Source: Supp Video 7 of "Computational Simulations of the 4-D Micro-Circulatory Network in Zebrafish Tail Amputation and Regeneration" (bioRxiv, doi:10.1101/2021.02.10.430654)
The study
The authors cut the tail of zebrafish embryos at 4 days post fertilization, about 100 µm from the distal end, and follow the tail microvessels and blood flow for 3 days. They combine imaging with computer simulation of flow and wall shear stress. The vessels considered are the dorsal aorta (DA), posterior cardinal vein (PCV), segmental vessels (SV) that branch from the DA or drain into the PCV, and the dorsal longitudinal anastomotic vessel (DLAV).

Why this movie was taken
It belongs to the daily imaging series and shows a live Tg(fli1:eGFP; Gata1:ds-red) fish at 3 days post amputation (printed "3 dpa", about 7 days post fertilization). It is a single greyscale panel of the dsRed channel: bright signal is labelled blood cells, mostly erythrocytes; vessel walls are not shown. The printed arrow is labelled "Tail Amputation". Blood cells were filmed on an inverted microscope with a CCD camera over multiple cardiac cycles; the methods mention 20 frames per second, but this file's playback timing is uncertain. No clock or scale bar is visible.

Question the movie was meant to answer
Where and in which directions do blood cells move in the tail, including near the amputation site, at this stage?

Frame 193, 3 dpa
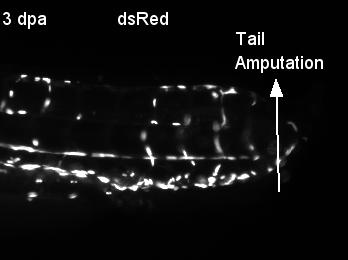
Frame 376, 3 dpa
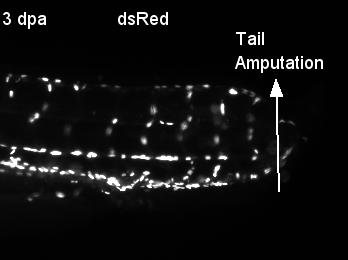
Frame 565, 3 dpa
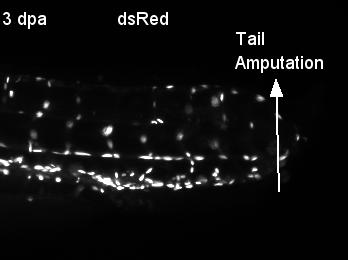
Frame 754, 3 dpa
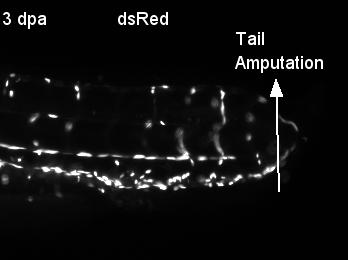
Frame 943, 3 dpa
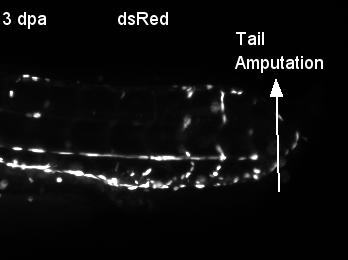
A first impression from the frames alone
Cell load swings over several beats although the beat stays regular. Frames and notes: the second vein goes from files of cells to nearly empty around frames 941-965 and is filled again by about 984. The loop also fills and thins over several beats. Arterial pulses continue throughout. Knowledge: uneven partition of cells at branches and cell-dependent resistance can, in network theory, cause spontaneous fluctuations. Inference: this small branching circuit may redistribute its own haematocrit. Random clumping of cells arriving in the DA is the simpler explanation.

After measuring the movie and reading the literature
Few cells per beat make tail vessels flicker
In one regrowing zebrafish tail, small vessels fill with and empty of blood cells while the heartbeat stays regular, and the swings are no larger than a few cells arriving per beat by chance would give, although that comparison depends on how single cells are counted.

The first reader saw some vessels of a regenerated tail fill and empty of blood cells although the beat is regular, and suggested that the small circuit might redistribute its own cells. First, the limits: the authors' network model with cell partition could not be run, no resistance or pressure was measured, and this is one fish over about 54 beats.

The emptying is real. The second vein is nearly empty at frames 931-950, refilling from 951 and above its mean by 971; it also empties near 871 and at 1001-1030. Variation between beats grows from 0.17 in the aorta to 0.28 in the distal artery, 0.38 in the dorsal vessel and 0.46-0.48 in the veins; the loop is 0.33. A swing organised over several beats was not confirmed: 2 of 17 segments show more memory than shuffled beats at p<0.05, and the loop shows none.

Chance arrival is enough for the size of the swings, with a caveat. Counting cells directly gives roughly one to seven per beat per branch, and 0 of 10 segments vary more than Poisson arrival allows, over one or four beats. Merged cells may make this test lenient. Using brightness, 10 of 11 segments are not above Poisson at the median cell brightness, but 11 of 11 are above if a cell is taken as dim as the lower quartile. Gaps travel with anatomical delay, 0.80 from dorsal vessel to second vein at 12 frames and 0.75 into the loop at 15 frames. The first vein and its sister branch do not trade cells.

Against simple delayed supply, aortic load does not predict the veins, and the second vein keeps a slow drift after its feeders are removed. The drift spans the whole record and overlapping vessels could produce it. A planted strong oscillation was detected; a weak one usually was not. At 931-940 cells gather at the first vein's junction while the dorsal vessel beyond is empty, which resembles known lingering at bifurcations, but this is one event.

Comparable swings occur in 3 of 3 other live movies, including an unamputated fish and 1 dpa before the loop, where slow memory is stronger. The loop is therefore not required.

No figure or supplement page of the source paper plots cell load over time. An earlier zebrafish study already reports variable fluxes and Poisson-like cell-number fluctuation. The finding is ordinary.

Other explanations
1. Self-generated redistribution or oscillation through cell-dependent resistance, about 5%. For: V2 given distal DLAVh and A has residual memory (variance ratio 2.06, p<0.001), also given DLAVh proximal (1.60, p 0.012) and DA (1.72, p 0.005); DLAVh proximal has it too (1.60, p 0.011). Against: the V2 peak period is the whole record; V1/V2 residuals are not opposed (+0.12), DLAVh/DLAVt only weakly (-0.20). A planted 10-beat modulation was found 60/60 at 70%, 43/60 at 50%, 13/60 at 30%, so a weak one is not excluded. The direct test, the authors' network model plus cell partition, could not be run here.
2. Slow variation of arterial supply, a contributor (about 8% as main cause). DA inlet peak near 10 beats p 0.07, variance ratio 1.46 p 0.04, but 1.21 p 0.15 with other beat windows.
3. Lingering at branch points, about 4% as main cause, plausible for single gaps. At 931-940 the V1/DLAV junction signal is 2.5 times its mean while the DLAV beyond is 0.03, then 2.35 at 961-970; one event. Cells arrested low in V1 make no significant difference to V1 upper or V2.
4. Image artefact, about 3%: left and right vessels overlap and slow cells raise occupancy, possibly feeding V2 drift.

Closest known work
Nearest: PMC5747476 (passages opened), zebrafish trunk. It reports strongly time-variable fluxes, typically one or two cells per vessel, expects Poisson noise, says cell-number fluctuations are comparable to the mean, and models occlusive feedback. Same phenomenon and proposed cause. Left as new: only the trace of individual gaps through the DLAV and a regenerated loop, which adds no new mechanism.
PMC9270315 (passages opened): theory of self-sustained haematocrit oscillation in a three-node network, citing in vivo and in vitro reports; the first reader's mechanism.
PMC11480766 (passages opened): lingering cells partly obstruct a microfluidic bifurcation; resembles the one event at 931-940.
PMC10721208 (passages opened): zebrafish cell-and-plasma model with cardiac pulsatility; slow load fluctuation not found in the passages read.
PMC6750893 and PMC13351919 were seen only as search results.

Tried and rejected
My first Poisson claim (all tested branches inside the range) was too broad: it rested on the median intensity unit. Repeating it with other units and by direct counting narrowed it.
Repeated frames: none. Slow spectral peaks in branch loads or residuals: none convincing except V2's record-long drift. Cells lodged low in V1: V1 upper 0.88 (null 0.76-1.31), V2 0.96, V1 outlet 1.21, just above its null 0.83-1.18. A cell arrested in the DA at V2's foot, frames 410-540: V2 higher, not lower (1.30-1.38). Caveats: every third frame available; load is occupancy, not flux; the beat in the other movies is read from the frame-difference spectrum and in the unamputated file is close to the sampling limit for a smooth pulse; the vessel called V3 in my calls carries cells upward and is an artery.

